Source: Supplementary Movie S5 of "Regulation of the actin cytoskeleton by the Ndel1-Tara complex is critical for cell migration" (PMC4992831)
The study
The authors work with cultured SH-SY5Y human neuroblastoma cells and ask whether two proteins, Ndel1 (best known for microtubule-related roles) and Tara (an actin-bundling protein, also called TRIOBP-1), act together on the actin cytoskeleton and cell movement. They overexpress or knock down each protein.

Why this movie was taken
It is one of a set of live recordings used to follow filopodia, thin actin-containing protrusions at the cell edge. Here the cells overexpress Ndel1 together with Tara Δ413–499, a Tara deletion mutant lacking amino acids 413–499; other movies show control cells, either protein alone, and wild-type Tara with Ndel1. The signal is RFP-UtrCH, a fluorescent probe that binds F-actin, shown in greyscale in a single panel. Spinning disc confocal microscope, one image every 10 s for 20 min (121 frames). No clock or scale bar is printed.

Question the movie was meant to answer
How does peripheral F-actin behave over time in these cells, and how long do individual filopodia last from appearance to disappearance?

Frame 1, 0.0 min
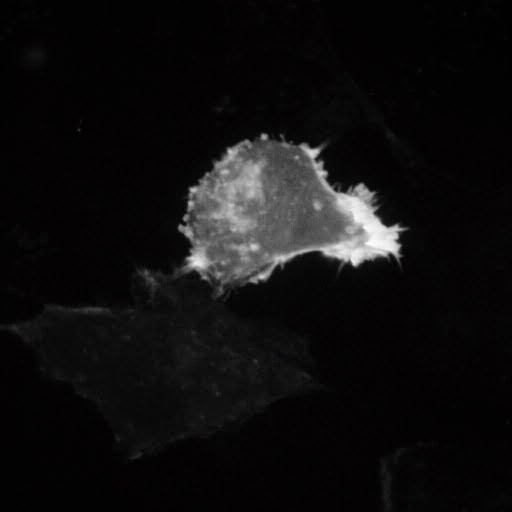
This SH-SY5Y cell carries a polarised actin cortex, with its F-actin concentrated in a narrow protrusion at one end where UtrCH is brightest and short spikes fan from the margin. In motile cells generally, branched networks push out sheets and ruffles, while parallel bundles of filaments growing at their tips form filopodia. A filopodium lasts as long as tip assembly and bundling outpace rearward flow and disassembly. Tara bundles actin, so losing residues 413–499 could alter how Ndel1 and Tara together stabilise these bundles; the movie tests this through filopodial lifetime.

At the start, the cell already bears many protrusions. Thin filopodia project from the actin-rich end, while the broad, rounded end carries mostly short, blunt knobs, perhaps small ruffles, adhesions or retraction remnants. Between them, smooth, concave edges lined by F-actin suggest cortex under tension, probably contractile. Patchy F-actin in the body may be cortical or ventral meshwork. At the lower corner, fine fibres reach toward a neighbouring cell, whose faintness probably reflects low probe expression rather than little actin.

The shape suggests the narrow end leads, but one frame cannot show direction of travel, or which spikes are growing, shrinking or stable.

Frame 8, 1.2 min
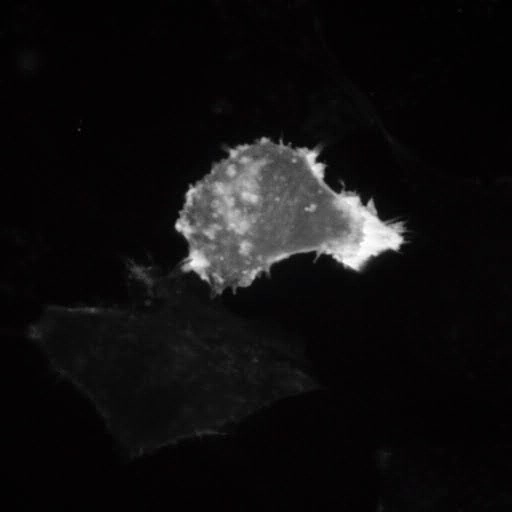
The cell is remodelling its actin edge within tens of seconds while its body stays in place, so this is local turnover rather than migration so far. At the narrow end, the F-actin-rich margin changes outline repeatedly, passing from spiky to rounded and back to pointed. The long filopodia beneath it have been lost, leaving a smoother, angular edge, while several fine ones now fan from the tip. Branched-network assembly probably pushes out the ruffles as bundles form, retract or are absorbed into them. By contrast, the spiky projection on the upper shoulder persists, so protrusion lifetimes already differ within one cell.

The concave edges keep their F-actin lining, consistent with steady tension. In the body, diffuse F-actin resolves into rounded patches, perhaps small dorsal ruffles, vesicle-associated actin or cortical clusters; a slight focus shift could contribute, since the neighbours' edges also fade. Without control cells, none of this can be assigned to the Tara deletion.

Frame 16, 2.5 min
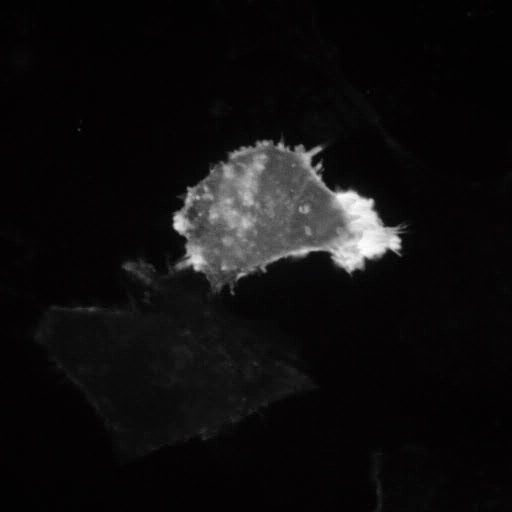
The narrow end is now in a ruffling phase: its actin network spreads sideways while the cell body stays nearly put. On the upper side, a spiky margin first fills out into a flat, angular sheet by 1.7 min, then within about 10 s becomes rounded and denser in F-actin. By 2.5 min it is a broad, lobed ruffle, with fine filopodia remaining mainly at the tip. Probably branched assembly pushes the sheet out and, where adhesion is weak, it folds back; folding would also make UtrCH look brighter.

The upper shoulder does the reverse: its broad actin-rich base thins around a long filopodium that has stood there in every image since the start. Its tip was blurred at first, perhaps because it rose above the focal plane, and is sharper by 2.3 min. Just below it, a slender second filopodium is clear at 1.7–2.2 min and collapses by 2.5. So one bundle endures beside others that turn over within a minute.

In the body, a small F-actin cluster opens into a ring and a second small structure appears below it. These may be actin-coated vesicles, such as macropinosomes, or tiny dorsal ruffles; a membrane marker would be needed to decide.

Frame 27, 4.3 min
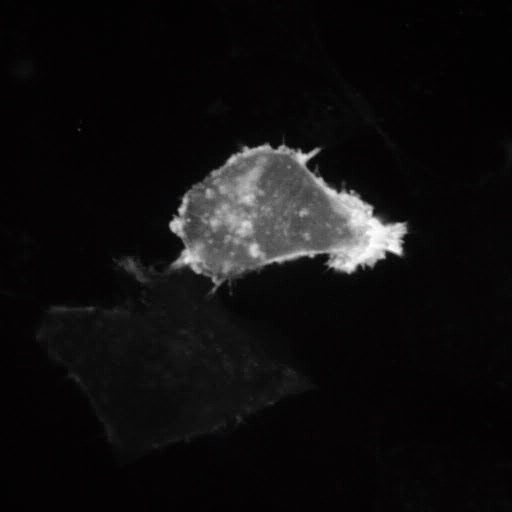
The large ruffle at the narrow end is subsiding, and its actin is being reorganised into a flatter margin. Its upper lobes sink into a sloping edge and F-actin becomes less dense toward the body, while the tip broadens by 4.3 min into a serrated fan. Probably the folded network is disassembling or flowing rearward while assembly continues at the tip. The rounded end, not this one, has crept outward, by about 5% of the cell's length since the start.

One filopodium can be followed through nearly its whole life. It is a short spike on the ruffle's upper edge at 2.8 min, is longest at about 3.3–3.5, shortens by 3.7 and is only a faint stub by 4.3, so it lasts roughly 1.5 min. The long shoulder filopodium outlasts it, implying a more stable bundle or firmer anchorage. At the lower corner, another filopodium extends from about 3.3 min and is still there at 4.3, beside a thinner one already some three minutes old.

In the body, the earlier ring breaks into small clusters, and a new ring near the lower edge at 4.0 min becomes a compact spot by 4.3. That could be a closing dorsal ruffle or a macropinosome, though focus could contribute.

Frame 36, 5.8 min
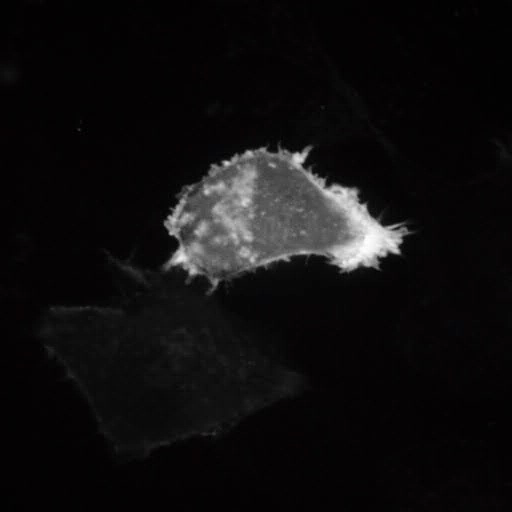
The narrow end is consolidating its actin into one broad wedge, with filopodia emerging from its tip. The notch between the sunken upper ruffle and the tip fills in, and by 5.8 min the serrated fan carries several longer, finer spikes. Probably branched assembly fills the sheet while some filaments are bundled at its margin. This end gains no ground; the rounded end has instead crept outward by about 7% of the cell's length since the start, so assembly in the wedge is not carrying the cell its way.

Beneath this end, fine filopodia absent at 4.3 min are long by 4.7, lie at different angles at 4.8 and 5.0, and are gone by 5.3. Either they pivot, as filopodia with free tips do in other cells (PMC8960877), or different spikes replace one another; either way each lasts under about a minute. The shoulder filopodium, present since the first image, now shortens as its base thickens into a forked stub, perhaps as its bundle is drawn back into the cortex. The lower-corner filopodium remains extended.

The rounded end also remodels, its blunt knob giving way to short spikes, so protrusive turnover is not confined to the narrow end.

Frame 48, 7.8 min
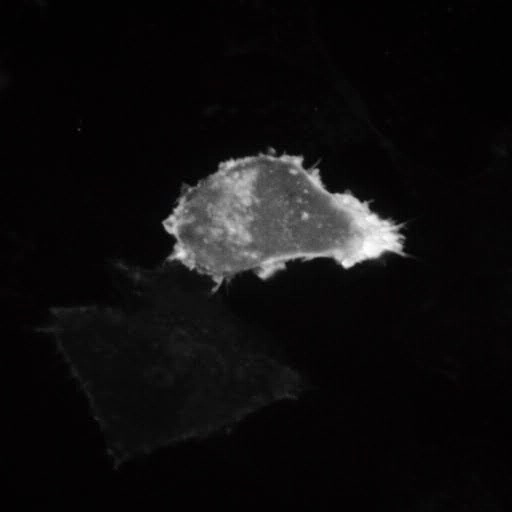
The cell is now opening a new protrusive site on its lower concave edge, which until now had been mostly smooth. Small F-actin bumps appear there by about 7.2–7.5 min, and within some 20 s one becomes a broad, lobed ruffle. The F-actin lining remains behind it, so the edge can protrude without dismantling its probably contractile cortex. Local activation of branched assembly, for instance by Rac and Arp2/3, is a likely cause but is not shown.

At the narrow end, the lower margin draws into a point by 6.5–6.8 min and again at 7.3, rounding off each time. An upper lobe swells at 7.5 and flattens by 7.8, while tip filopodia keep changing.

The shoulder's forked stub narrows to a single spike by 6.5, then sinks into the cortex by about 7.0 as fine spikes emerge just beside it. This filopodium was present in every image since the start, so it lived at least seven minutes. The filopodium at the lower corner is still extended after more than four minutes, perhaps because it is anchored. In the body, coarse actin patches become finer and more diffuse, through turnover or a focus change.

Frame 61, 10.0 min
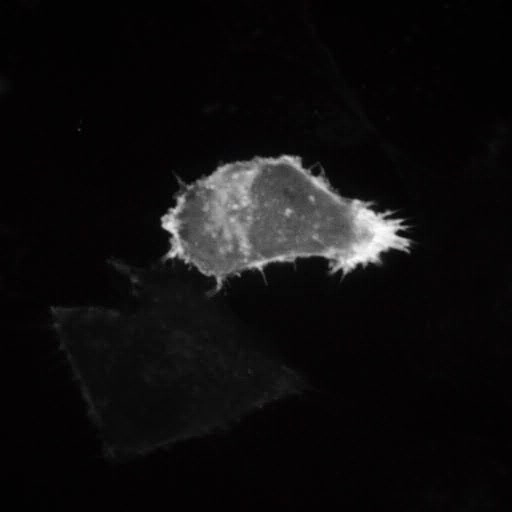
The cell is shifting its edge from ruffles toward filopodia. The lobed ruffle on the lower concave edge proves short-lived: it narrows by 8.2 min, tapers into a single spike by 8.5 and is nearly gone by 9.0. A filopodium stands at about the same place by 9.3, shortens, and is thin but extended at 10.0. Branched actin probably disassembles while some filaments converge into bundles, leaving a site that can nucleate protrusion again; whether the later spike reuses the same bundle is unclear.

The narrow end alternates too. Its lower lobe becomes spiky at 8.2, rounds again by 9.3, and sprouts several filopodia by 9.7, until by 10.0 spikes surround the whole actin-rich cap. The body barely moves.

On the shoulder, spikes shorten after 8.5 and curved, loop-like ones replace them, suggesting flexible, weakly anchored bundles. The lower-corner filopodium curves like a hook from about 8.2 but persists, now for more than six minutes, so filopodial lifetimes remain very uneven.

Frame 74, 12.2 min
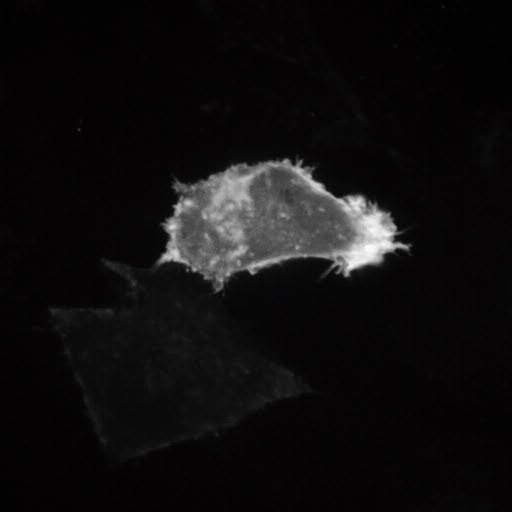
The narrow end swings back from filopodia to ruffling, so the shift I described at 10.0 min was one phase of a recurring alternation. Its cap tapers to a wedge with long tip filopodia by 11.0 min, raises a pointed sheet on its upper side by 11.5, and is a broad, lobed ruffle by 12.2 with only a few spikes at the tip. Branched assembly probably expands the margin and engulfs or outgrows the bundles, though some may simply retract.

The lower concave edge loses its filopodium by about 10.7 and becomes smooth again with its F-actin lining intact, so that site's protrusive activity was transient. On the shoulder, the loop is gone by 10.3, and a cluster of short, straight spikes takes over.

The lower-corner filopodium finally shortens after 10.5, ending a life of about seven minutes, the longest fully followed so far. A short knob remains, so the site outlives its filopodium. At the rounded end, the corner nearest the neighbour draws into a tapered point, perhaps an adhesion under tension. The body outline changes little in this interval.

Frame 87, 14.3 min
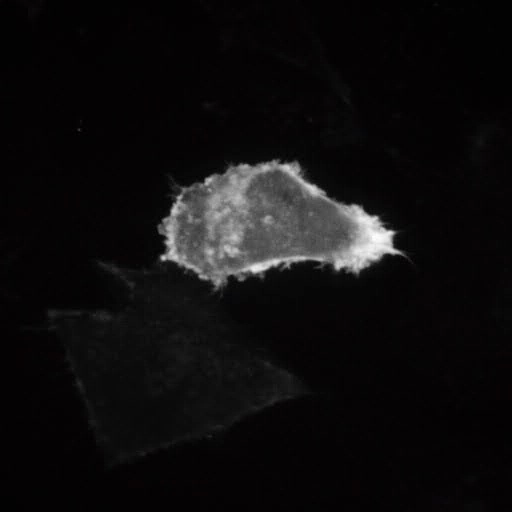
The narrow end turns back from ruffling to filopodia within about 20 s, making the alternation faster than the two-minute steps suggested. The broad upper ruffle collapses by 12.5 min into a spiky margin with a long spike at 12.8, refills into a rounded lobe by 13.3, then sprouts spikes again before tapering to a wedge by 14.3. Probably the branched network disassembles or flows rearward while surviving filaments are bundled.

Beneath this end, a filopodium slants toward the body at 12.2–12.5, a long one stands nearly perpendicular at 12.8, and none remains at 13.3, so pivoting and replacement are again possible. At the tip, by contrast, a single filopodium separates from a forked cluster at about 12.8–13.0 and can be followed in every image to 14.3, already over a minute. It curves as it lengthens, implying a flexible bundle.

The concave edge, smooth at 10.7, thickens toward the rounded end and grows small F-actin bumps by 14.0–14.3, so it can become protrusive again. The lower-corner knob persists with finer spikes. The narrow tip draws back slightly as the rounded end edges outward, so the cap's activity is not pulling the cell its way.

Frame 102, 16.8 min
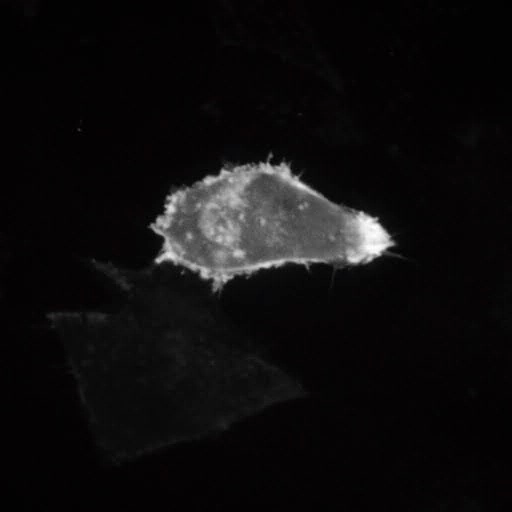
The narrow end is condensing its actin cap, withdrawing the sides while the tip nearly holds its position. Its margin alternates between spiky and rounded until about 16.0 min, then by 16.8 becomes a compact, smoother cone with denser F-actin, its brightest zone about a third smaller than at 14.3. Probably lateral protrusions retract and their network flows inward or contracts. Thickening or folding could also raise the UtrCH signal, so this need not mean more filaments.

The bumps on the lower concave edge do become protrusive, extending into short filopodia by 15.2–16.0 that have mostly gone by 16.3. A fine filopodium then grows nearer the narrow end from 16.3 and is long by 16.8. The F-actin lining survives throughout, again separating brief protrusions from a stable cortex. Shoulder spikes lengthen by 15.7–16.0 and then shorten, while the lower-corner knob persists.

The tip filopodium can be followed in every image, straightening by 14.7 and dimming after about 16.0, so it is probably one bundle that has lasted nearly four minutes while the cap changed form around it. Its dimming may reflect loss of F-actin or a tilt out of focus. The rounded end sharpens into two points around a notch and advances by about 3% of the cell's length.

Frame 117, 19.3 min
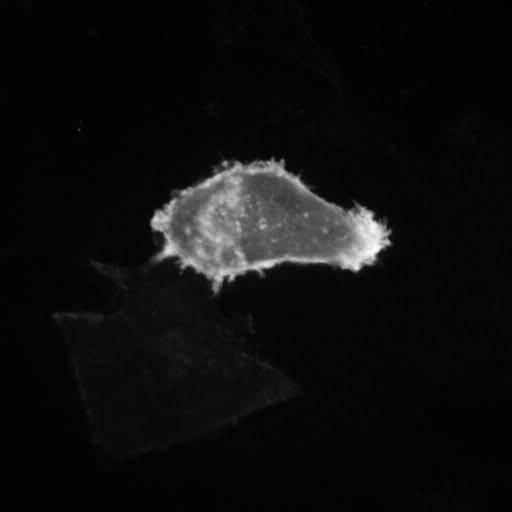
The narrow end reopens its condensed actin cap within about 30 s, so the compaction I described at 16.8 min was another brief phase. By 17.3 the cone is a blunt cap edged with short spikes. It broadens into a brush-like margin by 18.5, draws into a smooth cone within 10 s at 18.7, rounds off again and is spiky by 19.3. Branched assembly and bundling probably keep alternating there, without net advance of the body.

The filopodium beneath this end gains F-actin signal by 17.3, then shortens into a thick, knobbed spike at 17.7 and is gone by 18.0, ending a life of about 1.5 min. A second one, beside the lower corner, appears by 17.3, also has a knobbed tip at 17.7, and is lost by 18.0, so it lasts about a minute or less. The knobs could be actin buckling or coiling as the bundles collapse; in other cells, twist in the filopodial actin shaft produces such buckles (PMC8960877).

The tip filopodium is clear until about 17.3 and then fades to a trace, after more than four minutes. The lower-corner protrusion survives all three. On the shoulder, a curved loop at 18.0 gives way to short spikes, so long-lived sites again coexist with short-lived filopodia.

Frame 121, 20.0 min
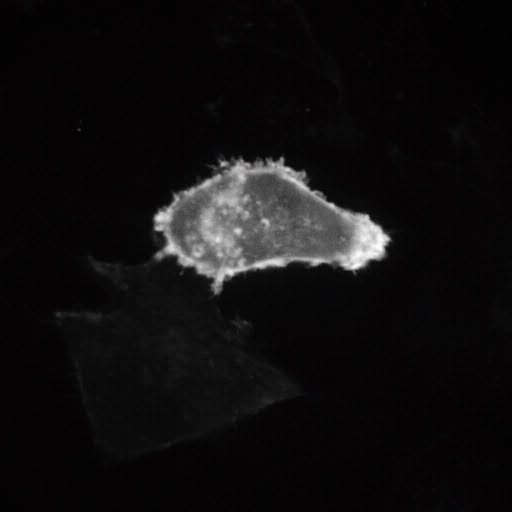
The cell ends the recording still recycling its edge actin, with little further displacement of its body in these last seconds. The narrow end draws its spiky margin into a smoother, tapered wedge by 19.8–20.0 min, while fine filopodia lengthen on the upper shoulder by 19.7–19.8 and small bumps or loops appear on the slope toward the narrow end at 20.0. Probably bundles at the narrow end retract or are absorbed into the network as assembly continues elsewhere; whether the sites compete for actin cannot be told.

A short spike on the lower concave edge is gone by 19.7, yet the F-actin lining beneath it remains. The lower-corner protrusion persists as a thick stalk. Since its one long-lived filopodium shortened soon after 10.5 min, what lasts to the end is the protrusive site rather than that bundle.

In the body, a central cluster opens into a hooked ring and another ring appears toward the rounded end by 20.0, again consistent with actin-coated vesicles or small dorsal ruffles. One cell cannot link these uneven lifetimes to the Tara deletion.

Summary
This cell keeps its peripheral F-actin in constant turnover, with a durable cortex beneath mostly short-lived protrusions. At the narrow end, UtrCH-labelled actin alternates between ruffles (2.5, 12.2 min) and spiky, filopodia-rich margins (10.0, 13.7 min), sometimes switching within 20 s, and condenses into a compact cap at 16.8 and 20.0. Branched assembly and filament bundling probably alternate there, although neither was measured. The lower concave edge makes transient ruffles and spikes at 7.2–10.0 and 14.0–16.8 min, yet its F-actin lining persists, consistent with a contractile cortex.

The cell also slowly reshapes. Over 20 min the rounded end advances by about 13% of the cell's length and the narrow tip withdraws by about 6%, mostly after 10 min. The upper margin sinks while the lower corner hardly moves, and the cell's outline area falls by about 11%. A speck on the substrate stays fixed, so this is not stage drift. The first guess that the narrow end leads is not supported.

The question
Partly answered. Peripheral F-actin is continuously remodelled, and filopodial lifetimes range from under a minute to at least seven. Short-lived examples are spikes beneath the narrow end (4.7–5.3), one beside the lower corner (17.2–18.0), and two lasting about 1.5 min, on the ruffle's upper edge (2.8–4.3) and beneath the narrow end (16.3–17.8). Long-lived examples are the shoulder filopodium (from before the recording to about 7.0 min), one at the lower corner (about 3.3–10.5) and one at the tip (about 13.0 to at least 17.3). These few, conspicuous examples are not an average: crowded spikes merge, pivot or leave the focal plane.

In single companion cells (control, Ndel1 alone, wild-type Tara with Ndel1), long spikes are denser along the edge. This cell has about half the control's density or slightly more, and a quarter to a third of that with wild-type Tara and Ndel1. That fits a loss of function in the deletion, but with one cell each, unequal probe brightness and spikes hidden in this cell's bright cap, the effect cannot be judged.

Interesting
First, the cell shifts toward its rounded end, away from its actin-rich cap. The cap may be a rear or an unproductive protrusion. Confidence is high for the shift, low for polarity. Hours-long tracking with nuclear, adhesion and myosin markers would test it.

Second, actin rings and clusters recur in the body (2.5, 4.0, 20.0 min), in both its smoother, darker region and its patchy, rounded half. They could be macropinosomes, actin-coated vesicles or dorsal ruffles. Confidence is high that rings occur, low on identity. Fluid-phase dextran, a membrane marker and z-stacks would distinguish these.

Third, a few filopodia last several times longer than their neighbours in the same cell, and the lower corner keeps a protrusion while other margins move. In other cells, myosin IIA at filopodial bases goes with longer lifetimes and filopodial adhesion needs its activity (PMC6689027), so anchorage under tension may explain both. Confidence is high for the long lifetimes, low for cause. Paxillin, cadherin and myosin IIA imaging, then laser cutting of the stalk, would test it.

